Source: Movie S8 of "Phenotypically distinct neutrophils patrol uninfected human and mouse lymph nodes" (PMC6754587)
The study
The authors use flow cytometry, confocal imaging and intravital two-photon microscopy to ask whether neutrophils are found in lymph nodes without infection or injury, and, if so, where they are and how they behave.

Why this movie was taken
It looks at neutrophils and dendritic cells (DCs) together in the cortex of an unstimulated node. GFP+ neutrophils isolated from bone marrow were injected intravenously into a CD11c-YFP mouse, and its popliteal lymph node was imaged in the living animal 24 hours later. On-screen key: GFP neutrophils yellow (yellow-green in the frames), CD11c DCs orange, Qtracker blue (labelled as high endothelial venule, HEV), collagen grey. The file opens with a title card and contains two time-lapse recordings, 15 to 20 min of real time, played at 3 frames per second. Z stack 40 to 80 µm; scale bar 20 µm; elapsed time is printed under the scale bar. White boxes were added by the authors to mark regions of interest. The interval between frames is not stated.

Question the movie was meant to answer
How do the transferred neutrophils behave relative to DCs in an unstimulated lymph node, and do the two cell types come into contact, and if so for how long?

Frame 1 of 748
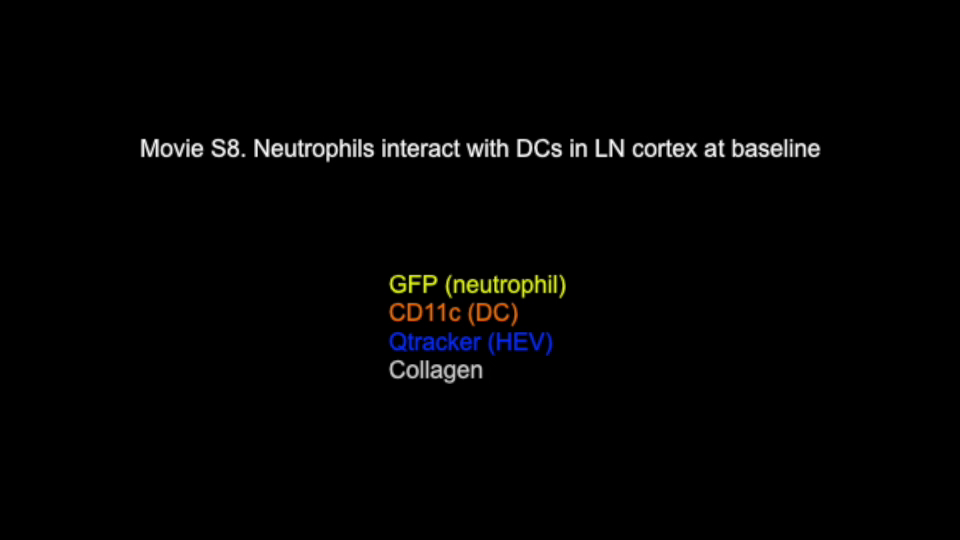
The system is the cortex of a resting mouse popliteal lymph node, where circulating cells meet the node's resident antigen-presenting network. From other work, blood leukocytes enter mainly through high endothelial venules, slowing on selectins, arresting through integrins such as LFA-1 and crossing the wall. Dendritic cells sit around these vessels and through the cortex, probing passing cells with their dendrites. Neutrophils are short-lived, fast amoeboid cells, classically thought to enter nodes in numbers only after infection or injury.

Here the donor neutrophils carry GFP, so any GFP+ cell came from the transfer and has had 24 hours to circulate and perhaps leave the blood. CD11c-YFP marks mainly DCs, although some macrophages also express CD11c. Qtracker fills the blood space, so it separates cells inside vessels from those in the tissue but does not itself identify a venule as high endothelial. Collagen outlines the capsule and fibres.

The test is whether neutrophils crawl past DCs, pause or stay attached. Lasting apposition with changed motion would suggest contact, while overlap in a projected stack could be chance. No tissue is visible yet: this frame is only the title card and key, and its claim of interaction remains to be tested.

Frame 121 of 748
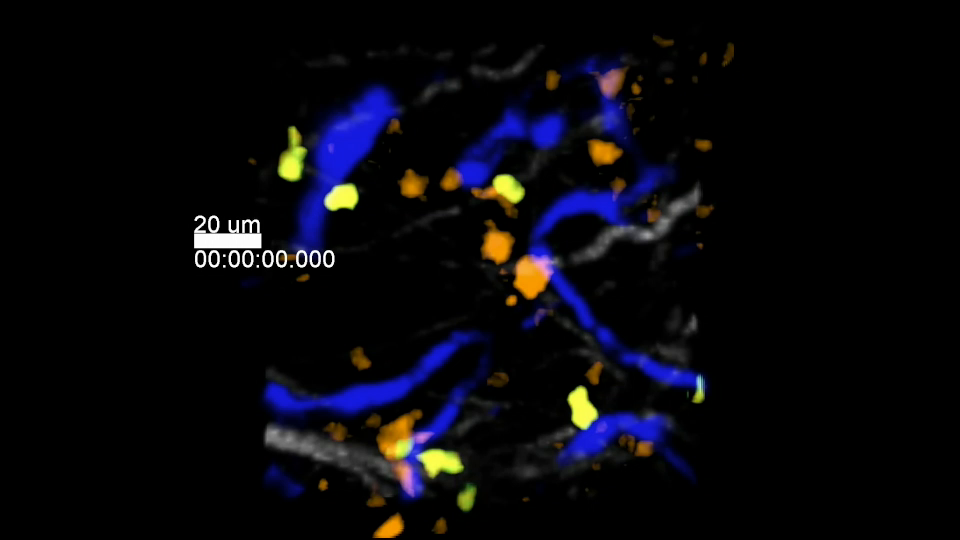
Transferred neutrophils are present in this resting node 24 hours after injection, and several appear to have left the blood. At time zero about seven or eight GFP+ cells are scattered through the field, and some lie clear of any Qtracker-filled lumen, though most remain within a cell length or so of a vessel. The neutrophil at the wide vessel lies almost wholly beside it, with only about a tenth of its profile overlapping the Qtracker, so it is probably outside the lumen, perhaps against the wall. Several cells are elongated or lobed, which fits amoeboid crawling, but one time point cannot show movement.

CD11c+ cells share this perivascular space. One neutrophil overlaps a large DC beside a narrow vessel branch, with a second neutrophil close by, and another abuts CD11c+ processes elsewhere; these are candidate contacts only. The DCs look compact, probably because their thin dendrites are too dim to show, so true contact could be missed. Some vessels are only about 5 to 8 µm wide, more like capillaries than HEVs.

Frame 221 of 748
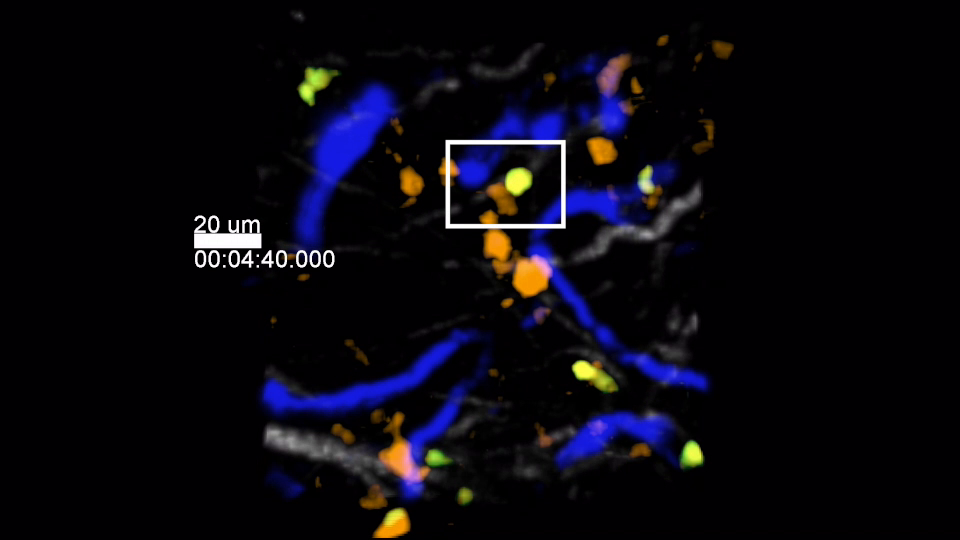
The transferred neutrophils are patrolling the resting cortex, but one has stopped beside a DC. This boxed neutrophil stays against the same CD11c+ cell in every view through 4 min 40 s, drifting only 3 to 4 µm and rounding up as the DC reshapes its processes. Adhesion is the likely brake, although a spent or dying neutrophil would also round up, and the projection cannot prove that the membranes touch.

Its neighbours show that the tissue permits movement. One travels about 20 µm alongside the wide vessel, repeatedly changing shape, as expected of actin-driven amoeboid crawling. The neutrophil at that vessel's edge covers about 15 µm in the first 80 s, crosses the whole vessel and by 2 min lies on the opposite side, its thin tail still over the Qtracker, before leaving the volume. Because it began outside the filled lumen, it probably crawled around the vessel and dragged its uropod behind; exit from blood is the less likely reading.

The lower perivascular neutrophils leave their DC within minutes, making that encounter brief. Others appear near vessels, perhaps from neighbouring depths.

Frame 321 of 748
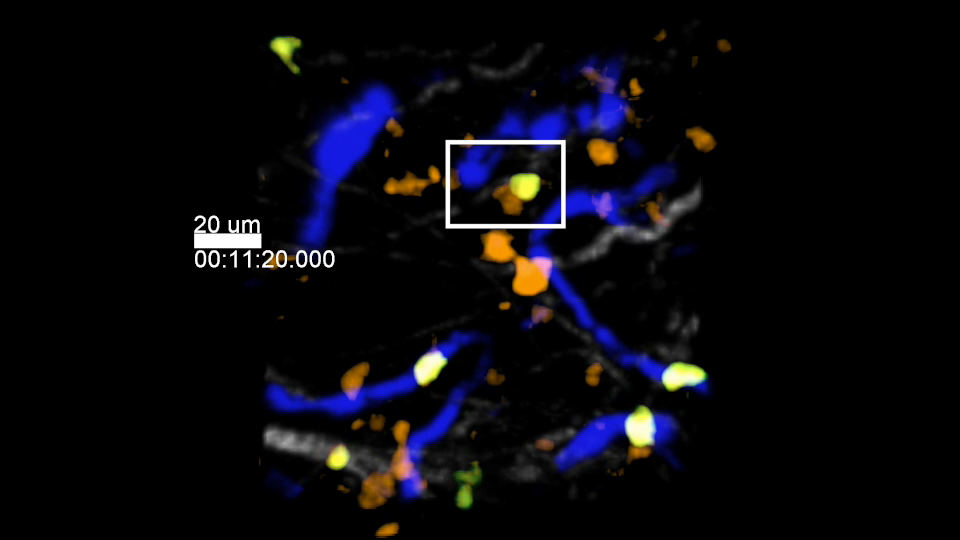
The resting cortex now shows two contact regimes: one neutrophil held at a DC for many minutes, and others that pause briefly and move on. The boxed neutrophil is still against the same CD11c+ cell at 11 min 20 s, shifting only a few micrometres but alternating between rounded and stretched forms. That continuing shape change weakens the dying-cell explanation and fits a live cell tethered by adhesion, its partner still unknown.

A second neutrophil works around a small CD11c+ body, perhaps a DC process, from at least 4 min 40 s to 8 min 40 s. It then covers about 14 µm in 80 s to reach the narrow vessel, leaving the body behind, so contact need not end motility.

Another neutrophil crawls onto the wide lower vessel and slows there. A third abuts the large lower DC for a minute or so, then travels about 23 µm through the tissue in 80 s and reaches the left vessel at 10 min. Both arrive from outside the bright lumen, so they are probably following the outer wall or its matrix; re-entry into blood is possible, but projected overlap with Qtracker cannot show it.

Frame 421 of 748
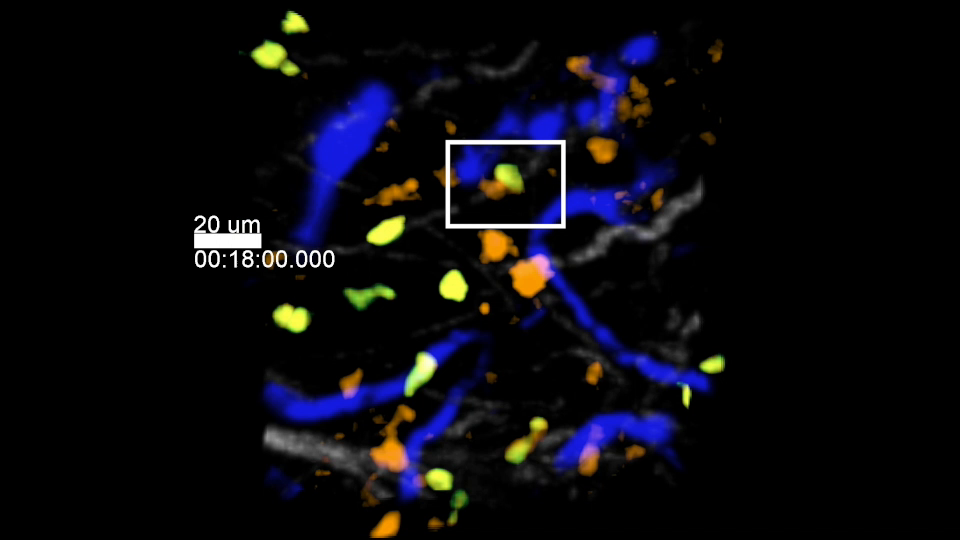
The boxed neutrophil is still held at its DC at 18 min, giving apposition throughout this recording, and the pair shifts together by a few micrometres, which chance overlap in projection would not readily explain. The neutrophil keeps changing shape, so its actin machinery is probably active while adhesion limits travel.

Elsewhere contacts remain brief. A neutrophil probably the same as the one paused on the left lower vessel departs after 13 min 20 s, approaches the central DC pair by 15 min 20 s, touches or nears a DC process, and is clear by 18 min. The neutrophil on the wide vessel appears to cross to the neighbouring narrow one by 14 min 40 s; such a route favours crawling outside the lumen over re-entry into blood.

Visible neutrophils rise from about seven to about thirteen, including several in tissue with no filled vessel. New entry, migration from adjacent depths or slight focal drift could explain this. Imaging damage could also attract neutrophils, but they remain dispersed rather than swarming to one site.

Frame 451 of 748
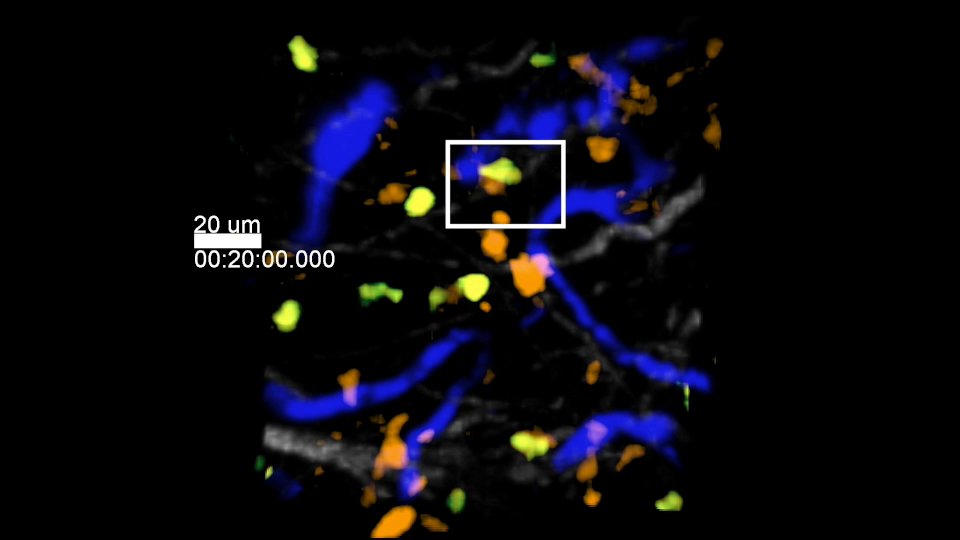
Neutrophils keep moving between vessel walls and the tissue around DCs, and one now crosses a vessel. At 18 min this cell lies along the lower-left vessel, where a neutrophil, probably the same one, had touched the near edge from the tissue by the lower DC 40 s earlier. By 18 min 40 s its front reaches into the tissue on the other side while its rear still overlaps the Qtracker, and by 19 min 20 s it sits rounded just beyond the wall, about 10 µm from where it lay at 18 min. Seen alone the last step would look like exit from blood, but arrival from the opposite tissue favours crawling around the outer wall. At 20 min it is gone; a dim GFP+ cell farther in, beside faint CD11c signal, may be the same one.

Another neutrophil narrows into two lobes, probably squeezing through a tight gap, then regains one rounded body beside a CD11c+ cell after about 13 µm, a new candidate contact. Two overlapping cells could mimic the lobing.

The boxed neutrophil still overlaps its DC at 20 min but now stretches to about 12 µm, its leading end reaching over the neighbouring vessel tip. It may be remodelling its hold or starting to leave.

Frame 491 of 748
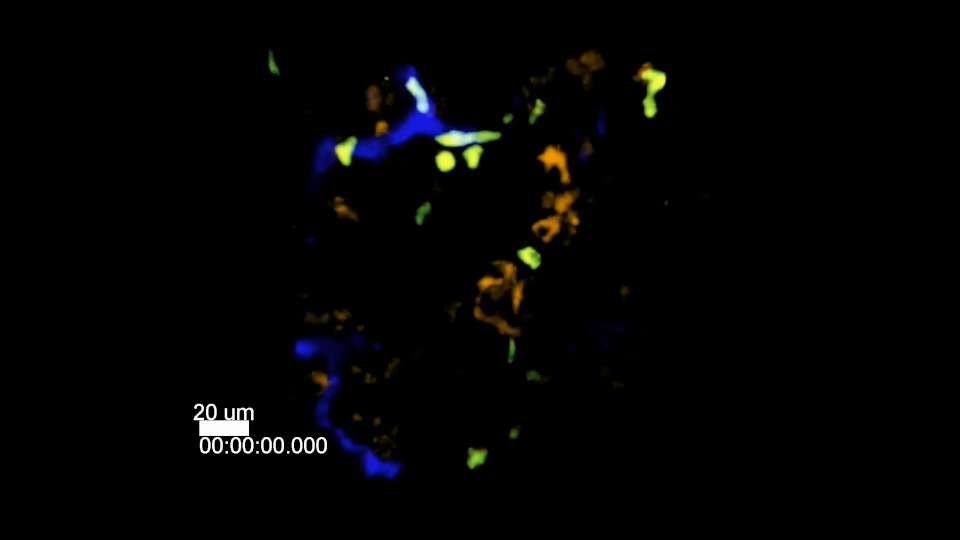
A second recording starts here at time zero, so these are different cells in a new field, and nothing that differs from the previous frame is a response. The boxed neutrophil's contact was last seen intact at 20 min, so its full duration remains unknown.

In this field the transferred neutrophils gather around a branched vessel about 8 to 10 µm wide. Two GFP+ profiles lie lengthwise along its branches and overlap the Qtracker, as cells squeezed inside a narrow lumen or crawling along its wall would. The longer one, about 26 µm, may be two cells in line. Two more compact neutrophils sit within a cell length outside the filled lumen, probably already in tissue. This arrangement would fit entry from blood, but one time point cannot show crossing.

The CD11c+ cells form a branched, looping network, with processes clearer than before. One neutrophil lies between two such clusters, nearly touching the lower, and another overlaps CD11c signal at the field's edge; both are candidate contacts.

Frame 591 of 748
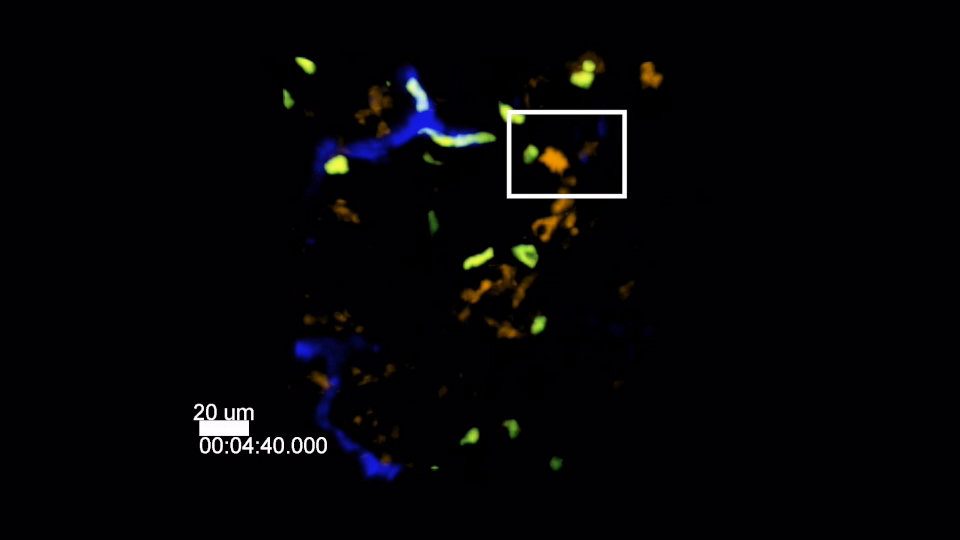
The boxed DC gains a neutrophil from the surrounding patrol. It has no GFP+ neighbour through 2 min; a dim cell, probably the same one, appears about 14 µm away at 3 min 20 s and lies against the DC by 4 min 40 s. That is roughly 10 µm/min, and the DC's position barely changes, so the neutrophil is the partner that travels. Whether it adheres is still open.

Other encounters differ in length. At the upper-right DC the GFP+ signal separates into two neutrophils by 40 s and both have left by 2 min, while another reaches the CD11c+ cell at the top by 3 min 20 s. The neutrophil between the two DC clusters stays put throughout as the lower cluster's processes rearrange. A gap of about 4 µm persists between them, so tethering to that DC is possible only if a process too dim to show bridges it.

The two neutrophils aligned with the vessel also hold position, the longer changing shape, which fits adhesion inside the lumen. A rounder neighbour passes from one side of this vessel to the other by 1 min 20 s and, probably the same cell, is back by 2 min 40 s. Such a round trip favours crawling over the outer wall rather than exit from blood.

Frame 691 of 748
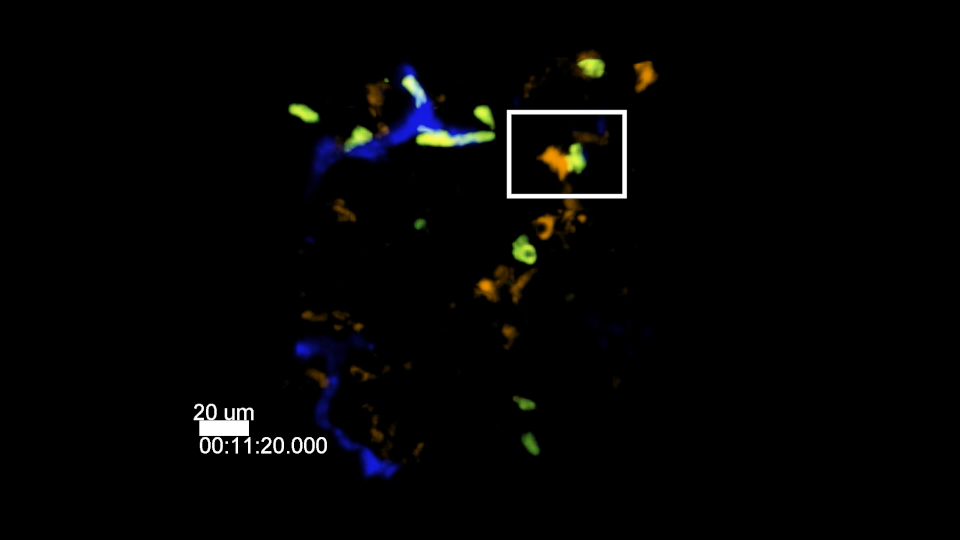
The boxed DC meets neutrophils in succession. Its first partner is gone by 5 min 20 s, so that contact was brief and any adhesion short-lived. At 7 min 20 s another neutrophil, or the same one returning, lies at the tip of the nearby vessel, and by 8 min it stretches from there toward the DC. Its front reaches the DC at 8 min 40 s, and the cell crosses to the far side by 10 min. It covers about 20 µm in 2 min, then shifts only 3 to 4 µm by 11 min 20 s, bunching against the DC. Travel followed by slowing fits integrin-type adhesion or local guidance, although it could be passing over the DC at another depth.

Other neutrophils visit the top and lower DC clusters and leave, while the one between clusters remains.

The vessel-aligned profiles stay put. At 5 min 20 s the longer one parts into two segments with Qtracker between them, which suggests two neutrophils in line, probably in the lumen; its tapered end extends and withdraws by several micrometres. Nearby, a neutrophil probably rounds the vessel's tip between 10 min and 11 min 20 s, and another joins its wall from the tissue at 9 min 20 s. Both favour crawling along the outer wall over one-way exit from blood.

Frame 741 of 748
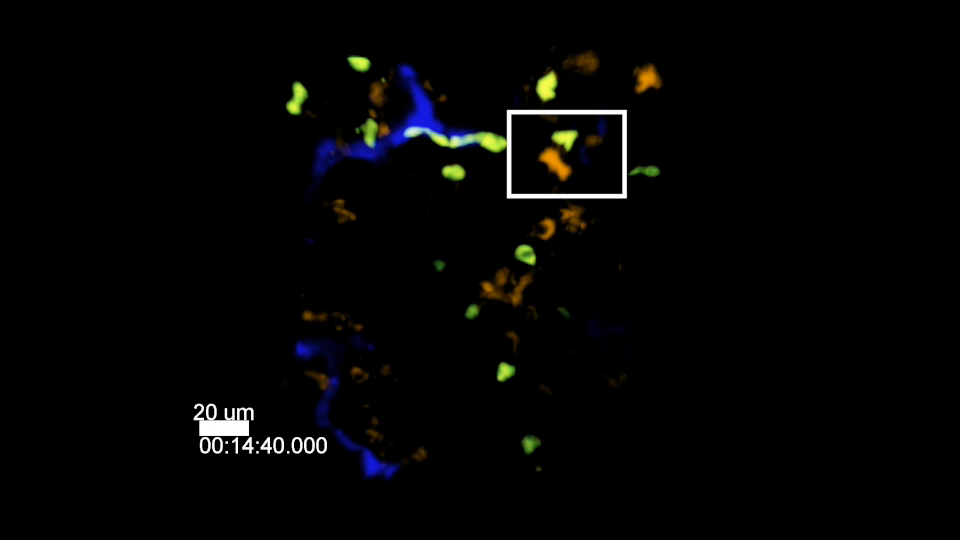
The neutrophil beside the boxed DC lets go gradually. It stretches along the DC's flank at 13 min 20 s, lies just off its upper end by 14 min, and at 14 min 40 s is still about 2 to 3 µm clear. Apposition from about 8 min 40 s thus lasts roughly 5 min; if adhesion held it, the bond was reversible, and the DC barely moved. The neutrophil between DC clusters remains in place, even as another neutrophil brushes past it at 13 min 20 s, while the one on the top DC leaves by 14 min 40 s.

The neutrophil in the vessel's upper branch, so far stationary, shifts to the branch end and disappears, probably crawling out of the volume rather than being swept away by flow. At 12 min a neutrophil peels off beside the longer profile and moves clear. It is probably the cell that joined that wall from the tissue minutes earlier, so this is better read as a round trip than as exit from blood. Another rounds the vessel tip and ends in line with the longer profile. Such wall-guided crawling may use the narrow channel between endothelium and reticular cells, where lymphocytes crawl around HEVs (PMC9715433). Contacts therefore range from about a minute to several minutes in this field, without swarming.

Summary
In a resting node's cortex, transferred neutrophils crawl through the space that vessels and CD11c+ cells share, slowing, touching and moving on. From other work, actin-driven amoeboid crawling and reversible integrin adhesion would produce this stop-and-go motion, although neither molecule is reported here. In the first recording, the boxed neutrophil stayed against one CD11c+ cell from 0 to 20 min, repeatedly changing shape and shifting with its partner by a few micrometres while nearby vessels stayed still; at the end it stretched over a neighbouring vessel. Neighbours travelled 10 to 20 µm within minutes, so the tissue permitted movement. In the second field, a neutrophil reached the boxed DC by 4 min 40 s and was gone by 5 min 20 s. Another, or the same one returning, came from a vessel tip, arrived at 8 min 40 s, crossed over the DC, slowed and had just separated by 14 min. The DC scarcely moved, so the neutrophils did the searching. Several neutrophils passed from tissue across a vessel and back into tissue, which favours crawling on the outer wall; none was shown leaving blood. No swarm formed.

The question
The movie answers partly. Neutrophils patrol among largely stationary DCs and repeatedly come into apparent contact. Duration varies: under 80 s (second recording, around frame 591), roughly 5 min (frames 651 to 731), and at least 20 min (frames 121 to 451). The longest value is a minimum because contact already existed at the start and persisted at the end. Slowing, joint displacement and reshaping support real contact, but projected stacks cannot prove membrane apposition. Two selected fields cannot give a contact frequency or show more contact than chance, and nothing here reports signalling or a functional consequence.

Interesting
The neutrophil profile along the narrow vessel in the second recording is probably at least two cells: at 5 min 20 s it parts into segments of about 13 and 14 µm with Qtracker between them. Its length of about 40 µm at 14 min 40 s includes a separate crawler that had just drawn level with one end, so it is not simple lengthening. Neutrophils may be held nose to tail in a capillary while others use its outer wall. I am fairly confident of two cells, less of which side; mixed-label donor cells and an endothelial label in unprojected stacks would settle both.

The neutrophil parked between DC clusters kept a GFP-poor centre in nearly every view, while its neighbours were evenly filled. It also stayed about 4 µm from the nearest visible DC edge for most of the recording, so contact may not explain its arrest. A large vacuole holding ingested material might. Confidence in the dim centre is high, in the vacuole low, since a nucleus could look similar; membrane, nuclear and phagosome-pH dyes would test it.

Visible neutrophils rose from about seven to about eleven or twelve in the first recording, mostly after 11 min, without a clear rise in the second. The filled vessels kept nearly constant area except in one corner, which argues against a wholesale focal shift but not against local influx or migration from adjacent depths. Laser damage is possible, but in the study's laser-damage recording neutrophils collect around the lesion, which they do not do here. Confidence in recruitment is low; varying laser dose, deeper stacks and blocking entry with anti-L-selectin (CD62L) would separate them.

